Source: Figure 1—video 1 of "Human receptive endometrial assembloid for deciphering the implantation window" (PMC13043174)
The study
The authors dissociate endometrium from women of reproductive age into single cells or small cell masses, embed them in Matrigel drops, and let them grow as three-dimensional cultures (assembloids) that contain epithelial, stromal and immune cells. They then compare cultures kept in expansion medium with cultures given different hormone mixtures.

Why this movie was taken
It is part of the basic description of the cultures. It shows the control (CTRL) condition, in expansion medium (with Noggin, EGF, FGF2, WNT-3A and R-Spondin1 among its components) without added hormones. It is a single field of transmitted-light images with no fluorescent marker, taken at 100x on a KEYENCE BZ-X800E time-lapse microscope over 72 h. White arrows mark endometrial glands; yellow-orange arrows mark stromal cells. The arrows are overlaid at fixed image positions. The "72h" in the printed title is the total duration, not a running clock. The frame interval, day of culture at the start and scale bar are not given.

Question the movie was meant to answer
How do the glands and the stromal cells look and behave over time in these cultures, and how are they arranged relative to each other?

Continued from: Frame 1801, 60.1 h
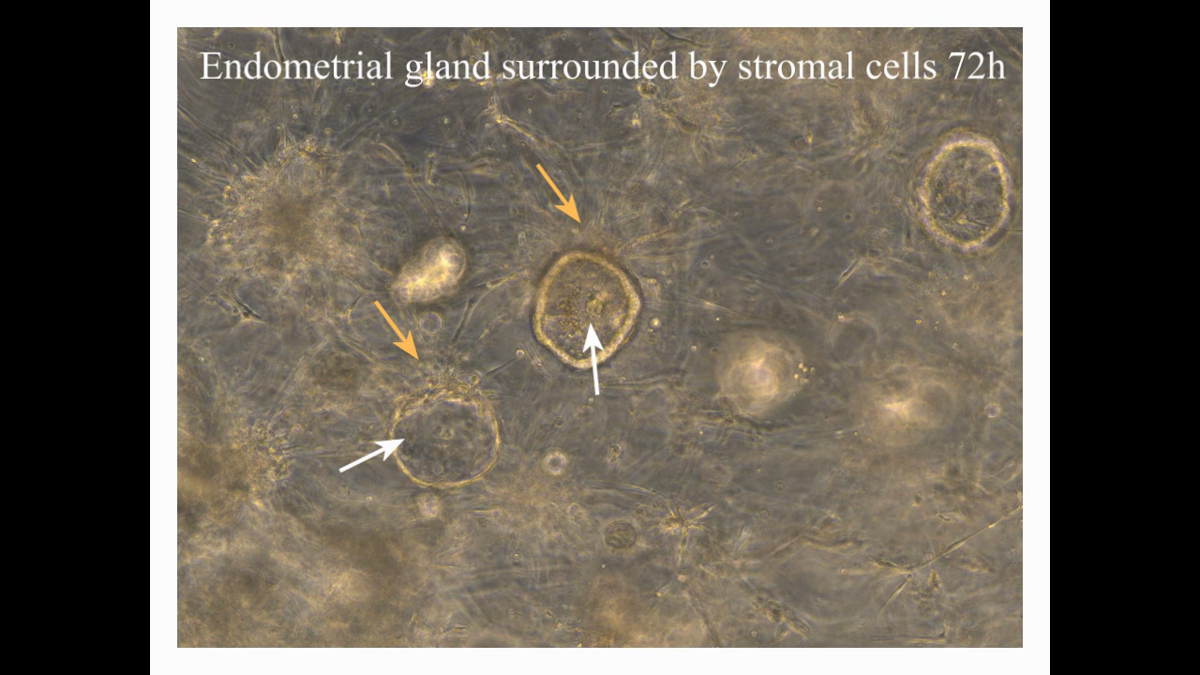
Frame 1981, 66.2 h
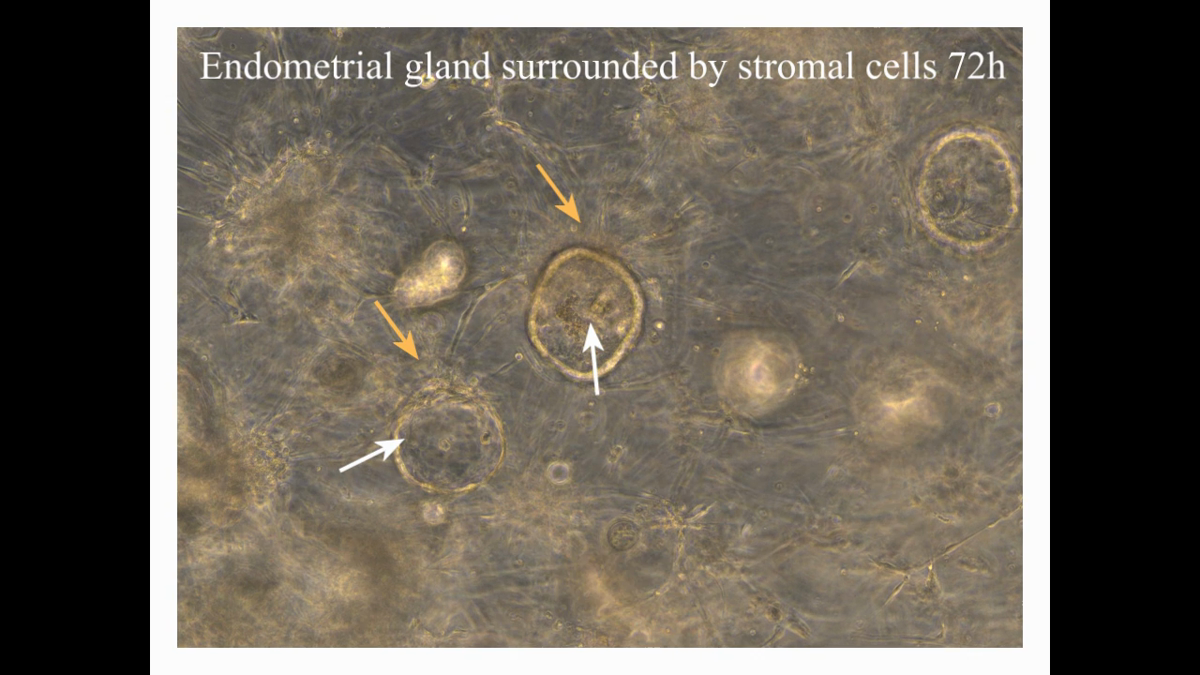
The larger marked gland and the oval gland keep filling, while the smaller marked gland has nearly stopped. The larger gland gains about a tenth in diameter, mostly away from its stromal tuft, and its angular flank rounds out; it is now widening faster than at any earlier time. The oval gland gains about 12%, widening more than it lengthens and so becoming more circular, as expected when lumen pressure spreads tension evenly around a sealed epithelium. Granular clumps remain inside the larger gland, so its contents have not fully dispersed.

The smaller gland gains only 2-3% but shifts slightly sideways and away from its stromal tuft, and small bodies in the gel around it also shift away from the tuft side. A round body in the gel beyond the free end of the larger gland is displaced farther. The surrounding gel is probably being pushed by the larger gland's growth, though stromal forces could contribute. The layered contours on the smaller gland's stromal side persist and spread along the wall, possibly as stromal cells lying against it or as epithelial folds, but still form only a partial cap in this plane.

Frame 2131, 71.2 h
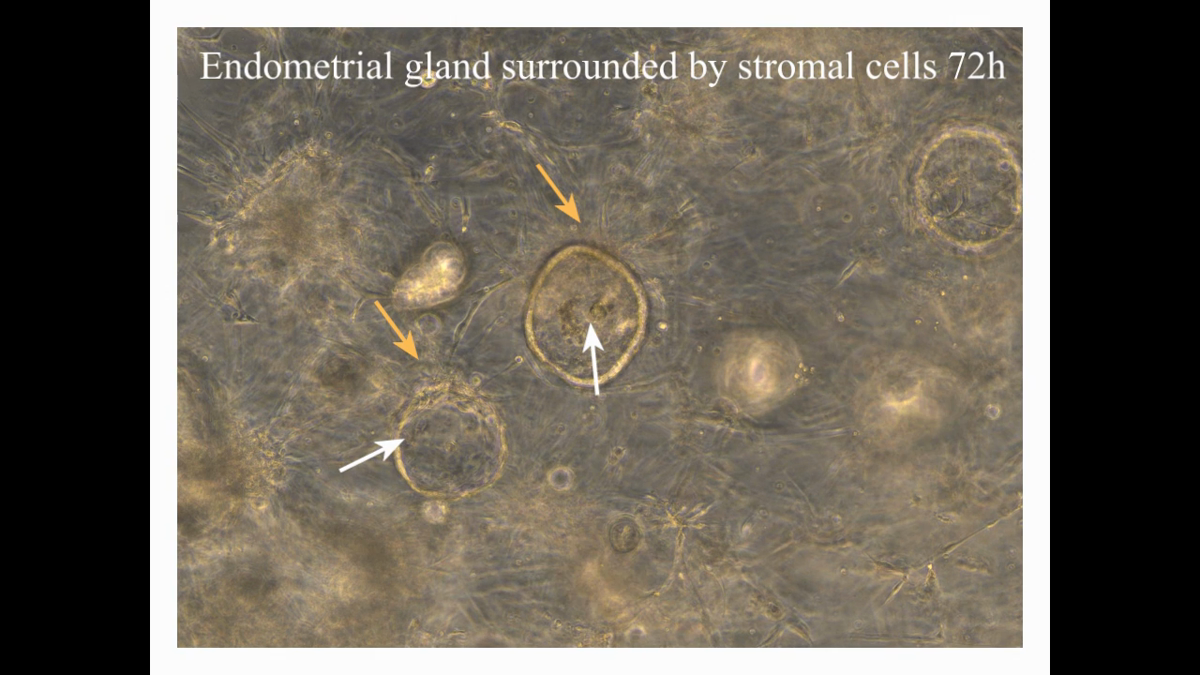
The larger marked gland is still filling without slowing, while the smaller one has almost stopped growing and its wall is changing. The larger gland gains about 7% in diameter in five hours, at least its earlier pace, and its granular contents stay clumped. It now widens on nearly all sides, including slightly toward its stromal tuft, so the one-sided expansion I described earlier is not a fixed rule. The oval gland also broadens slightly as its rim blurs, though it now reaches the edge of the field.

The smaller gland again shifts slightly away from its stroma. Its stromal side thickens into a deeper, layered band and its flank turns wavy. Perhaps stromal cells are gathering and tugging there, or the epithelium is slackening or folding as pressure eases; focus drift may add to the texture.

Over three days without added hormones, these glands grew into cysts at staggered times. Their stroma stayed close but mostly one-sided: its cells rounded, elongated and spun long processes between the glands, without visibly enclosing any gland in this plane.

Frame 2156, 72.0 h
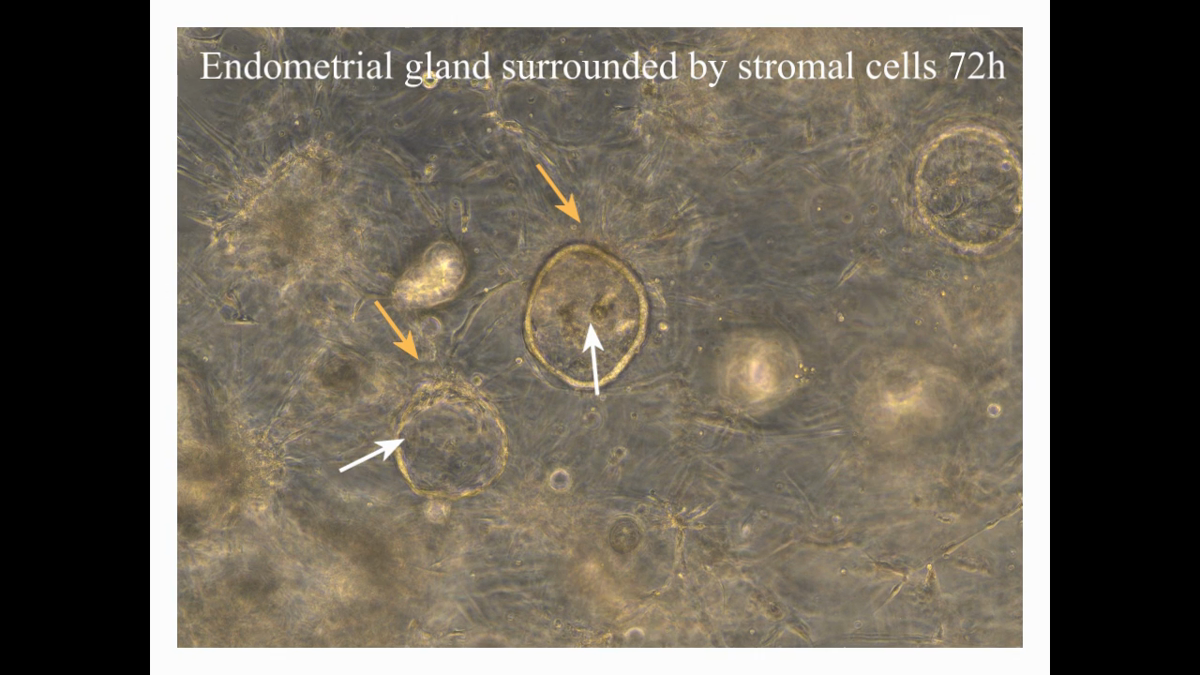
The recording ends with the glands still changing rather than at a steady state. Only one new hourly image separates this view from the last, and in it the larger marked gland widens by another 2-3%, no less than its pace over the preceding hours. Part of that could be focus, but nothing suggests that filling has stopped. Its wall stays smooth and unbroken, so the epithelium is probably still sealed and holding its fluid. Inside it, one granular clump looks looser and paler while its neighbour stays compact, as loose shed cells or secretion might drift or settle.

The smaller marked gland neither shrinks nor collapses. Its layered band beside the stroma persists, so that band is not a momentary flicker, but without further slackening there is little support for my suggestion that pressure is easing. The oval gland's rim looks crisper again, so the blurring I noted at 71.2 h was probably focus.

The stromal tufts hold their positions. In this plane, "surrounded" means partial caps and a shared fibroblast-rich gel, not a closed sheath.

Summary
Endometrial epithelium forms closed, polarised glands, while fibroblast-like stroma anchors in the surrounding gel. Over 72 h without added hormones, all three clear glands changed from compact granular bodies into thin-walled cysts, but not in step. The smaller marked gland thinned its wall and hollowed by 17 h at nearly constant outer size, began to inflate at about 20 h, grew fastest between 28 and 36 h, and nearly stopped after 60 h. The larger marked gland developed a lobed rim and dark centre by 36 h, opened from about 37 h, and was growing at its fastest when the recording ended. The oval gland kept a thick wall until about 45 h, then thinned and expanded. Both marked glands roughly doubled in diameter; the oval one reached about 1.6 times. Thinning walls and clearing interiors suggest that ions and water filled sealed lumens and stretched the epithelium, with division probably adding cells; neither was measured. Granular material, perhaps shed cells or secretion, remained inside. Stromal tufts stayed mostly on one side of each marked gland, while stromal cells between the glands rounded, elongated and extended long processes.

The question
The movie answers this partly. Gland behaviour is clear: 0, 17, 36, 60 and 72 h show compact glands becoming cysts, each on its own schedule. Stromal behaviour is less clear, because the culture was imaged about once an hour and the cells overlap. The cells are spindle-shaped or gathered in radiating tufts. One slender cell between the marked glands becomes a pair of round bodies at 43-46 h and elongates again by about 50 h, which suggests division. A long process grows there until, by about 53 h, it runs from the smaller gland's tuft toward the larger gland's. No long-range migration is obvious. The arrangement is close yet asymmetric: at 36 and 72 h, stroma caps one side of the marked glands, while the oval gland has no obvious cap. "Surrounded" fits a shared stromal gel better than a closed sheath, although stroma above or below this plane could be missed. Cell identity rests on the arrows and shape.

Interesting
Neighbouring glands inflate at different times in shared medium. Each may need its own lumen to seal or its ion transport to mature. The fastest growth here, about 3% in diameter per hour, is a pace that secretion could supply: gallbladder organoids given forskolin grew about 10% in an hour (PMC9171199). I am confident of the stagger, not its cause. Forskolin, CFTR inhibition, dextran leakage and EdU labelling would separate secretion, sealing and division.

Both marked glands often expand away from their stromal tuft. Stroma might anchor the wall or stiffen the gel, but my confidence is low: the oval gland, with no visible cap, grows just as unevenly, the smaller gland also shifted bodily, and the larger one later widened on nearly all sides. Bead tracking in the gel, stromal ablation and myosin inhibition, checked for direct epithelial effects, would test this.

A dense body near the marked glands becomes bean-shaped but never visibly opens. It could be an unsealed or wrongly polarised gland, a stromal aggregate or dying tissue; its out-of-focus position keeps confidence low. Confocal imaging of E-cadherin, vimentin, ZO-1 and an apical marker, with a viability dye, would distinguish these.

